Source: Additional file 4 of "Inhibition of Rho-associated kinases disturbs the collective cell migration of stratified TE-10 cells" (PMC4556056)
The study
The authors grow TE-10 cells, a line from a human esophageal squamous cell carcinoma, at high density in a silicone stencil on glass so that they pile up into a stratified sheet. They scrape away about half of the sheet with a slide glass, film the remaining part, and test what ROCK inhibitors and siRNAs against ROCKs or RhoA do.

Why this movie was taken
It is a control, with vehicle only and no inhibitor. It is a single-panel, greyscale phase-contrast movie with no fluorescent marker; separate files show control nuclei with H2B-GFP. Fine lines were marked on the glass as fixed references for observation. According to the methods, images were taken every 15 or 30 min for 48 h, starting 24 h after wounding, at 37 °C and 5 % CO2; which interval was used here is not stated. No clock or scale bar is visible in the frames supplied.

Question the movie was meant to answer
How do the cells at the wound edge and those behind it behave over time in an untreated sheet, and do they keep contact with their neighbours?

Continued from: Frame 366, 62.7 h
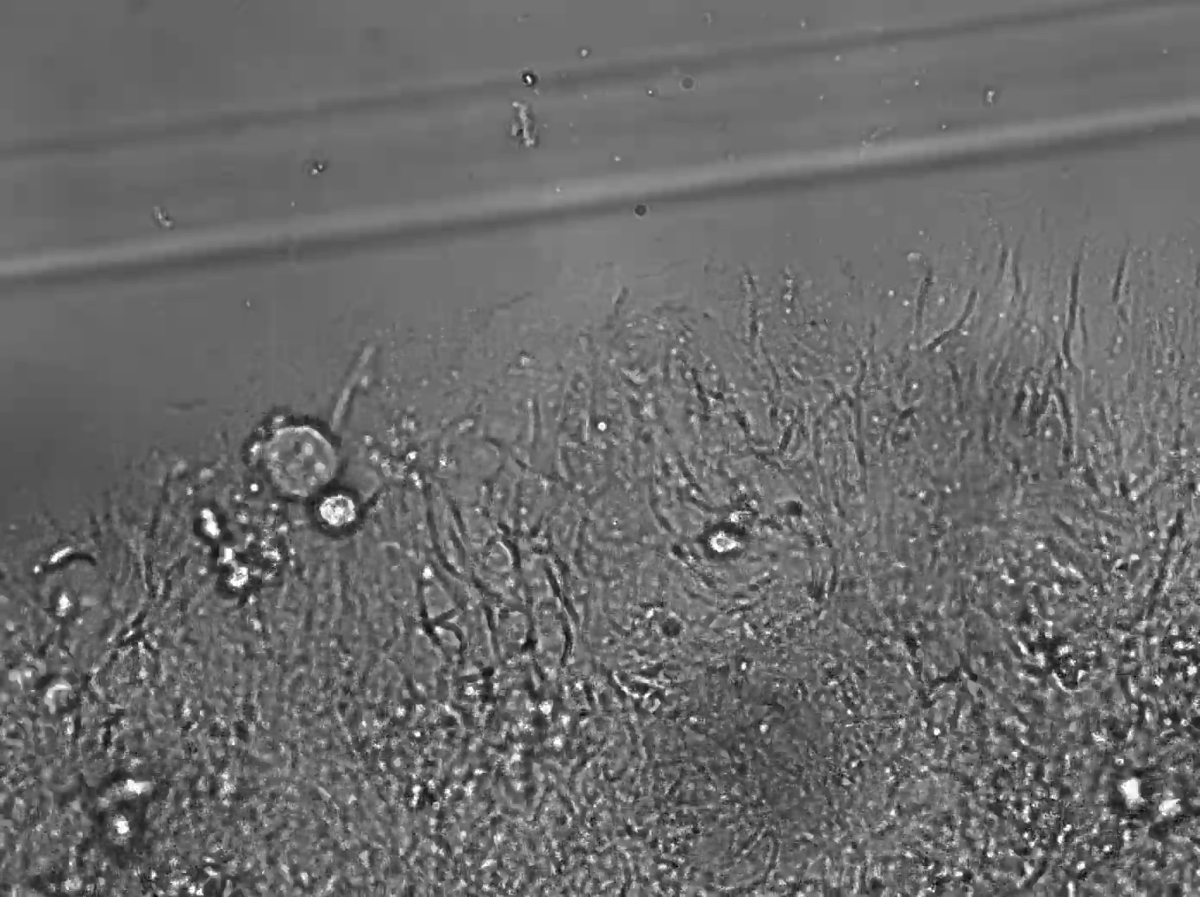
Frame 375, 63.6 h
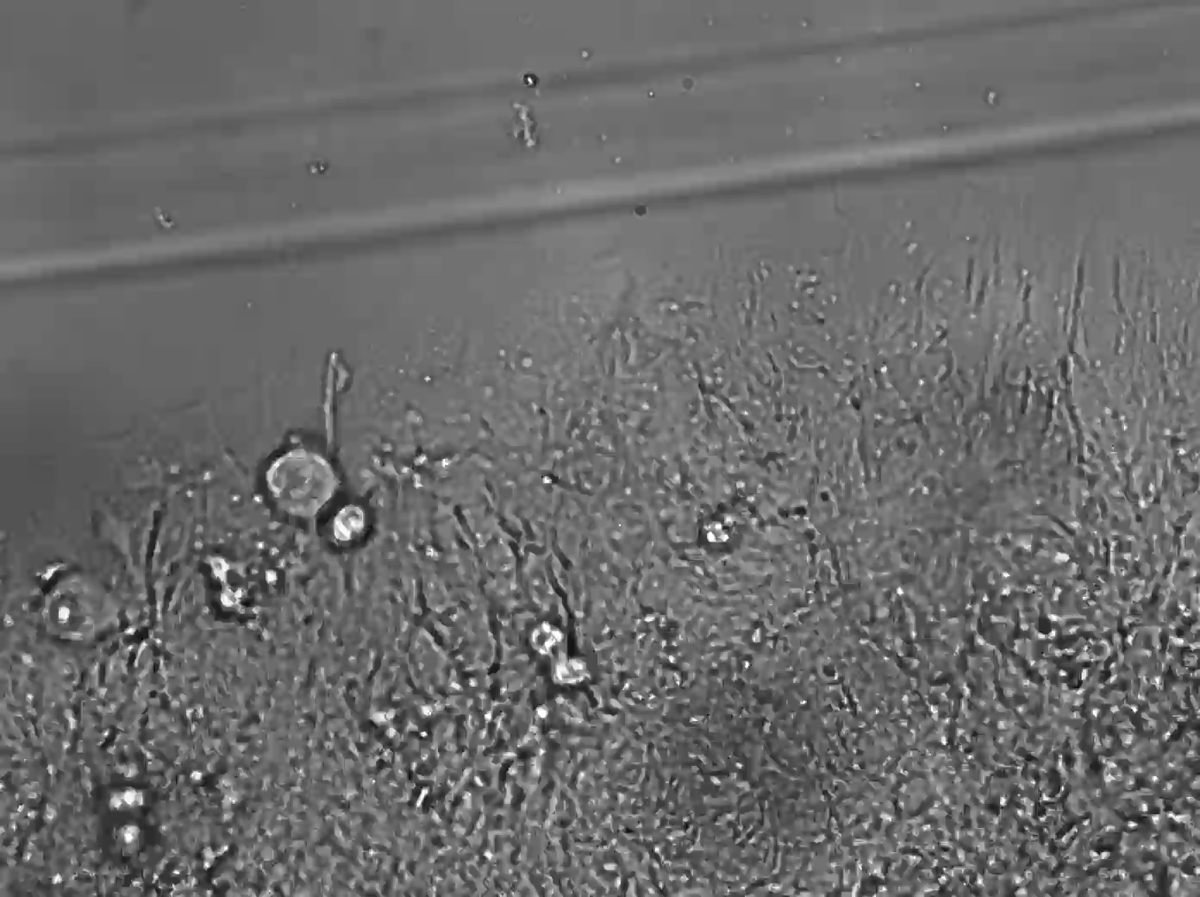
The rounded shoulder cell stays tense but stops blebbing: its outline is smooth by 63.2 h and still round at 63.6 h. A stable actomyosin cortex probably now contains its pressure. Its chromosomes have remained one condensed mass for more than four hours in the matched H2B-GFP movie, so it appears delayed in mitosis. In other work, tetraploid cells often build multipolar spindles (PMC3208627), which could cause such a delay. It and its refractile neighbour stay in contact and slip slightly rearward together. The attached rod swings at its outer tip while its base stays beside them, so it is not anchored to the glass.

Behind the bay, the looped dark lines thin into fewer, straighter strands, as if local tension had eased. A granular body appears beside them at 63.2 h and becomes two adjoining bright bodies by 63.6 h. No condensed plate or separating chromatin is seen there, so a fragmenting or loose cell fits better than division. The round cell at the far end keeps its star-shaped, unaligned chromatin and may also be delayed in mitosis.

The two bright bodies behind the lobe vanish by 63.2 h, probably respread or detached. The front gains little glass and shows no clear gap.

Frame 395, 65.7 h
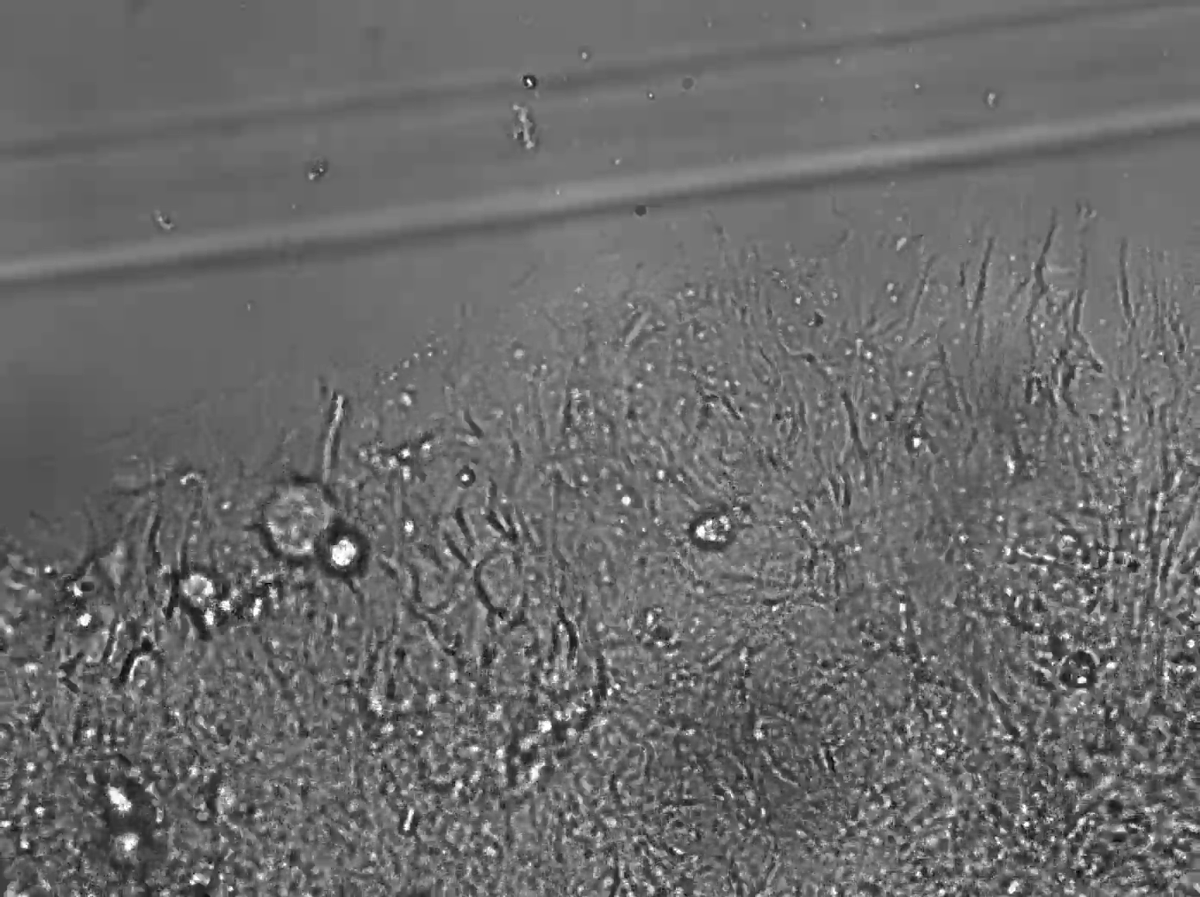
A far-end cell ends a disturbed mitosis in violent blebbing while the rest of the sheet keeps advancing. The round-outlined cell holds its shape to 65.0 h, bursts into a cluster of blebs at 65.4 h and has largely lost its refractile relief by 65.7 h. In the matched H2B-GFP movie its star-shaped chromatin, unaligned since about 60.7 h, becomes a smooth round mass by 64.7 h and then separates into two or three uneven masses by 65.7 h. Abnormal, possibly multipolar mitotic exit is therefore likely, with cortical myosin driving the blebs; apoptosis remains possible. Cells beside it leave no clear gap.

The rounded shoulder cell turns angular by 64.7 h, scalloped by 65.4 h, then granular and much less refractile at 65.7 h. Its chromosomes are still one compact mass, so its cortex has failed or relaxed without anaphase, and early death is plausible. The refractile neighbour stays round after about five hours, with no resolvable nucleus.

Behind the bay, the two bright bodies become one by 64.4 h and then lose their outline, favouring a loose or dying cell over division. Looped dark lines return there, so the easing of tension was brief. The lobe gains glass behind lengthening lines, and similar lines run deep behind its outer side, suggesting renewed pull on followers.

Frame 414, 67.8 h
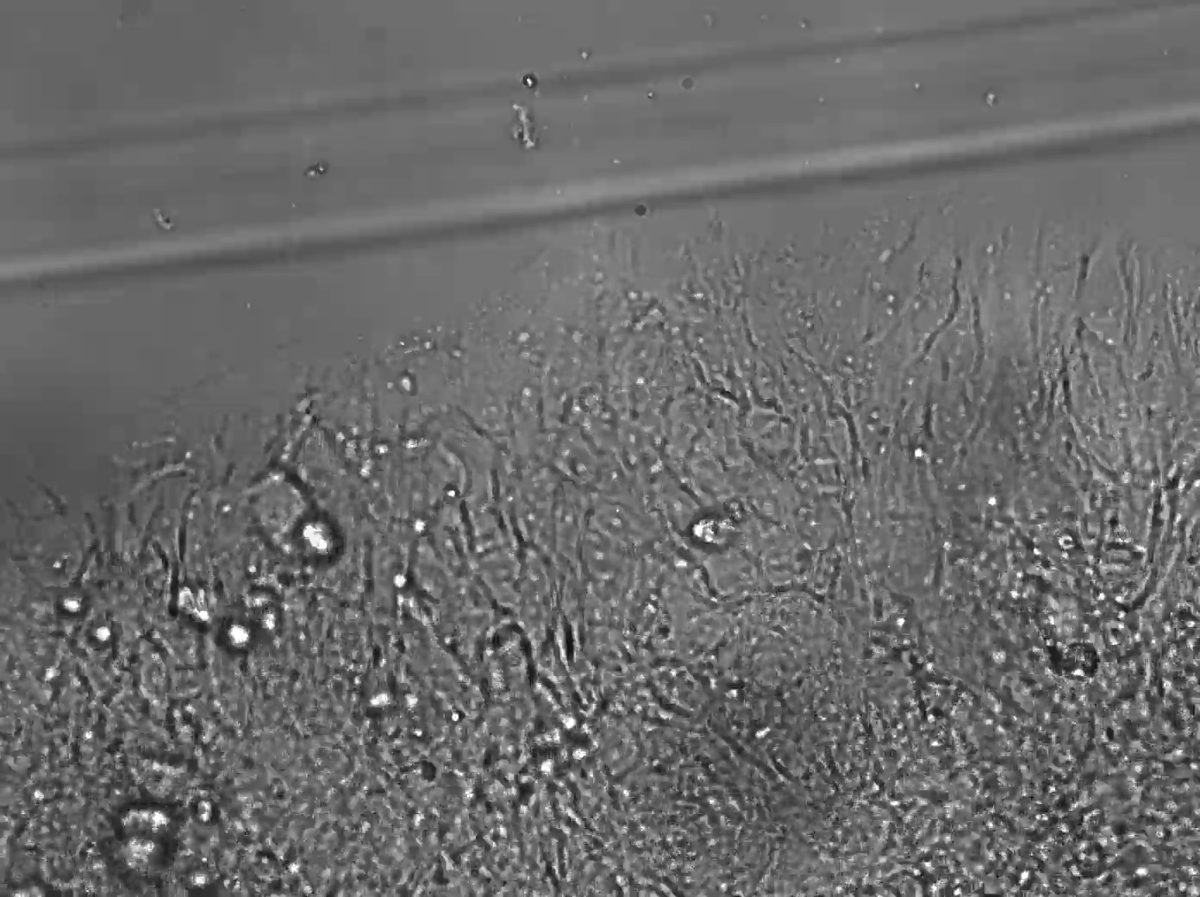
The shoulder cell has lost its rounded state without dividing and without opening a gap. It shrinks and dims by 66.4 h, is barely distinguishable by 66.8 h, and by 67.8 h leaves a pale, flat outline beside its neighbour. In the matched H2B-GFP movie its chromatin is still one bright, compact mass, not a reformed interphase nucleus, so a collapsed, dying cell fits better than successful respreading. In other work, mitotically arrested cells either die or slip out of mitosis (PMC3006339). The neighbour's refractile centre becomes a bar at 66.8 h, then irregular from 67.4 h; with no nucleus resolved, the bar is not evidence of mitosis.

Beside the persistent bright body near the edge, beaded material forms an elongated strand reaching toward this pair by 66.4 h, shortens by 66.8 h and becomes a compact, round body by 67.8 h. Myosin contraction pulling in a cell's process would explain this, although dying fragments could clump similarly.

Behind the bay, loops give way to longer, straighter lines perpendicular to the edge, suggesting pull on followers, though folding remains possible. Thin margin gains some glass ahead of the shoulder and at the flank toward the lobe. The lobe tip gains little.

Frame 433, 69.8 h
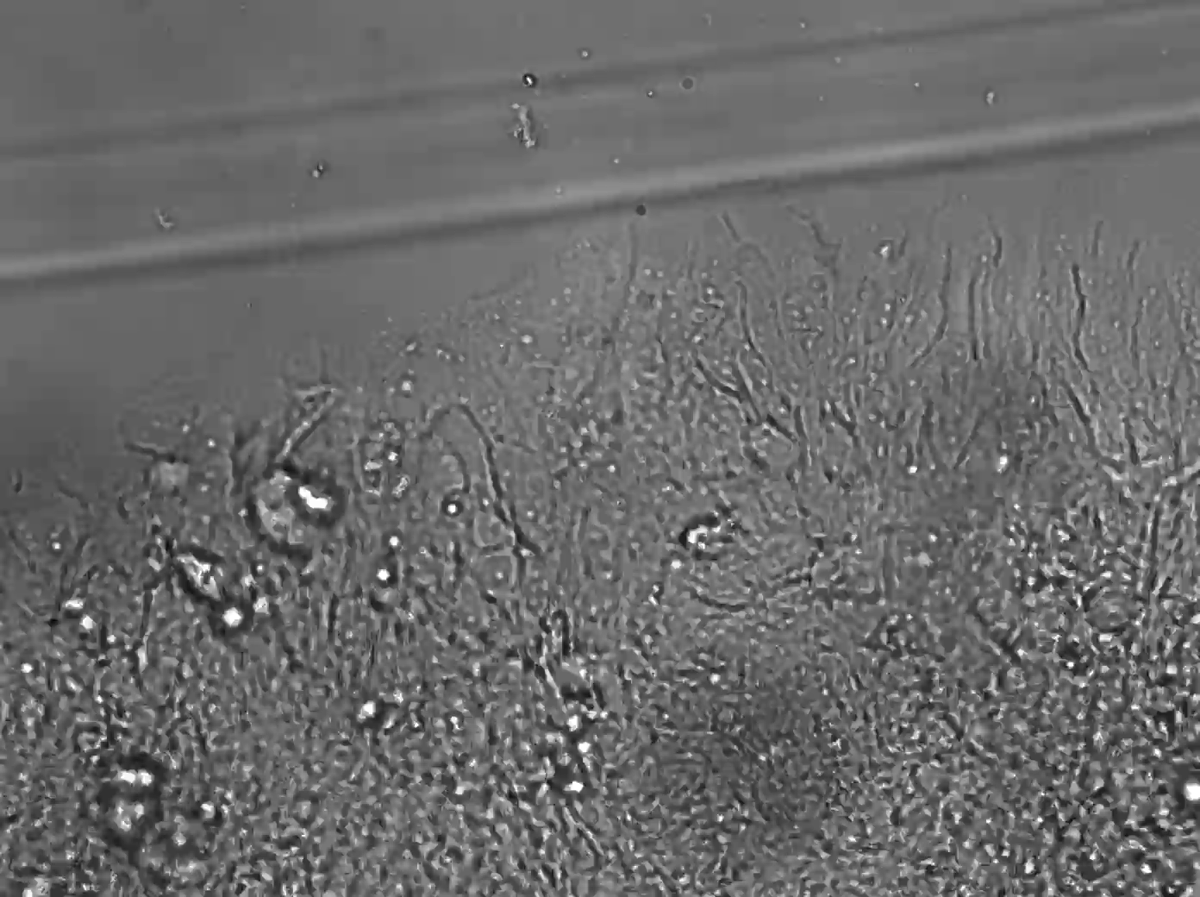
The shoulder cell still fails to divide or respread: its pale outline draws into a compact, sharply bordered body by 68.7 h, and a small dark spot then appears inside it. Renewed cortical tension fits, but with its chromatin one compact mass for over ten hours, a vacuolated dying cell fits better. Its bright, apparently nucleus-free neighbour stays pressed against it and by 69.8 h lies elongated over it within what looks like a shared border; engulfment is possible, overlap simpler. The pair shifts outward with the base of the rod, so the sheet beneath may be carrying it.

The lumpy body nearby also becomes angular and tapered, arguing against mere fragments.

Between shoulder and lobe, two cells round up within the sheet and divide. Their round outlines are clear at 68.7 h and fade by 69.8 h. In the matched H2B-GFP movie one plate splits by 69.2 h, and the other, present throughout, appears to split by 69.8 h. Behind the bay, shorter looped lines give way to a long arched line nearer the edge, probably shifting tension forward. Thin margin toward the lobe edges outward behind a smooth border, with no clear gap.

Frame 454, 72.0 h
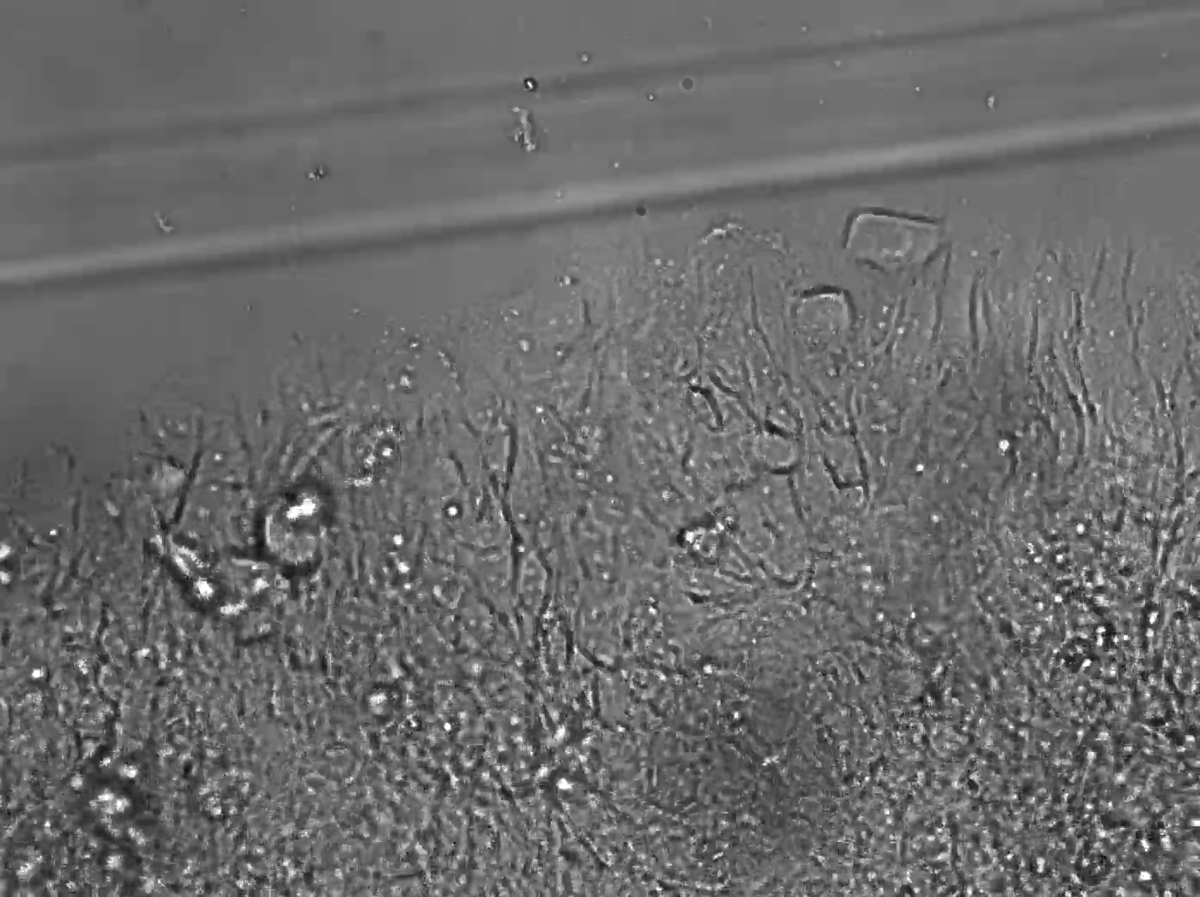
At the lobe tip, two margin cells enter mitosis one after the other. In the matched H2B-GFP movie the first nucleus brightens and compacts by 69.8 h; a long curved border appears by 70.5 h and draws back into a dome-shaped cell by 70.8 h, which then holds its position. By 72.0 h a second cell, nearer the glass, has become a raised, box-like body with pointed corners, and its large round nucleus has become a condensed ring, typical of prometaphase. Mitotic cortical tension pulling in a still-attached edge, as in the shoulder cell, explains both better than failing adhesion; no anaphase is seen before filming ends. Thin margin beside them shows no clear gap.

Behind the bay, the arched line gives way to long lines perpendicular to the edge, while branched lines form behind the lobe, suggesting that pull shifts again.

The refractile shoulder body stays over the pale cell's outline, keeping engulfment possible, and the pale cell's chromatin is still one compact mass. The angular body nearby breaks into a curved chain of lumps, restoring the case for a dying cell.

After 48 h of filming, the untreated margin has advanced unevenly, with cells rounding, dividing or dying without clearly breaking the front's continuity.

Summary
The TE-10 sheet advances by balancing protrusion against contraction while neighbours remain joined, and cells keep dividing within it. In other epithelia, Rac-driven actin pushes lamellipodia, RhoA–ROCK–myosin tension pulls on adhesions, and cadherin junctions pass force backward; none of these molecules is visible here. The H2B-GFP control movie of the same field identifies nuclei and mitoses.

At 24.0 h a ragged margin fronts a dense, piled-up sheet. Taut, arc-shaped borders form and yield repeatedly. One in the bay becomes U-shaped by 39.5 h, shrinks by 43.3 h and gives way to lamella by 45.8 h. Long lines perpendicular to the edge probably mark cells under traction, and they appear, fade and shift until 72.0 h. Many rounded cells are mitotic: chromatin plates split at about 38.7, 46.9, 53.0, 54.5, 56.0, 57.6 and 69.2 h, and daughters respread into a closed sheet. A binucleate shoulder cell condenses its chromosomes by 59.1 h, rounds by 62.7 h and never separates them. A far-end cell blebs at 65.4 h after about four hours with unaligned chromatin, and two lobe-tip cells enter mitosis at 69.8–72.0 h. By 72.0 h the bay and flanks have gained two to three times as much glass as the lobe, and a broader, flatter zone lies behind the margin.

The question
Together the two movies largely answer this. Comparing 24.0, 39.8, 53.5 and 72.0 h, margin cells advance unevenly by pushing, stalling and contracting, while the front stays visibly continuous. No cell clearly leaves it. The oval and the fibres beyond the edge carry no nuclear signal, so they are probably debris.

Followers move too. Behind the bay and flanks, nuclei advance with the edge but less with depth: at 51–57 h the deepest tracked moved about a fifth to a third as far as those at the margin. Behind the lobe they hardly moved. Contact is supported by the absence of clear gaps, although phase contrast cannot resolve junctions or separate layers. This control alone cannot test ROCK's role.

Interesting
1. The lagging bay and flanks catch up with the leading lobe, giving a straighter front by 72.0 h. Tension along curved borders could favour this, as could a better supply of cells from behind. I am confident of the evening-out, not its cause. Myosin imaging and laser cuts to taut borders, combined with nuclear tracking, would separate these.

2. The pile thins as the sheet spreads. At a fixed distance behind the front, nuclear label falls by roughly half over 48 h, while total label in the field does not. Stratification may thus be a reservoir, through upper cells moving down or basal cells spreading. Confidence is moderate, because layers blur together. Confocal stacks of mosaically labelled sheets, with proliferation blocked, would test it.

3. Mitosis locally reverses the edge. The binucleate shoulder cell holds one chromatin mass from 59.1 to 72.0 h while its margin slips back and the cell apparently collapses. In other cells, tetraploidy raises multipolar mitosis, especially when p53 is defective (PMC3208627), and arrest ends in death or slippage (PMC3006339). Failed spindle assembly is therefore a plausible cause, but unseen. Spindle and caspase markers would test it; two-colour membranes would show whether the refractile body over this cell is engulfed or merely overlying.

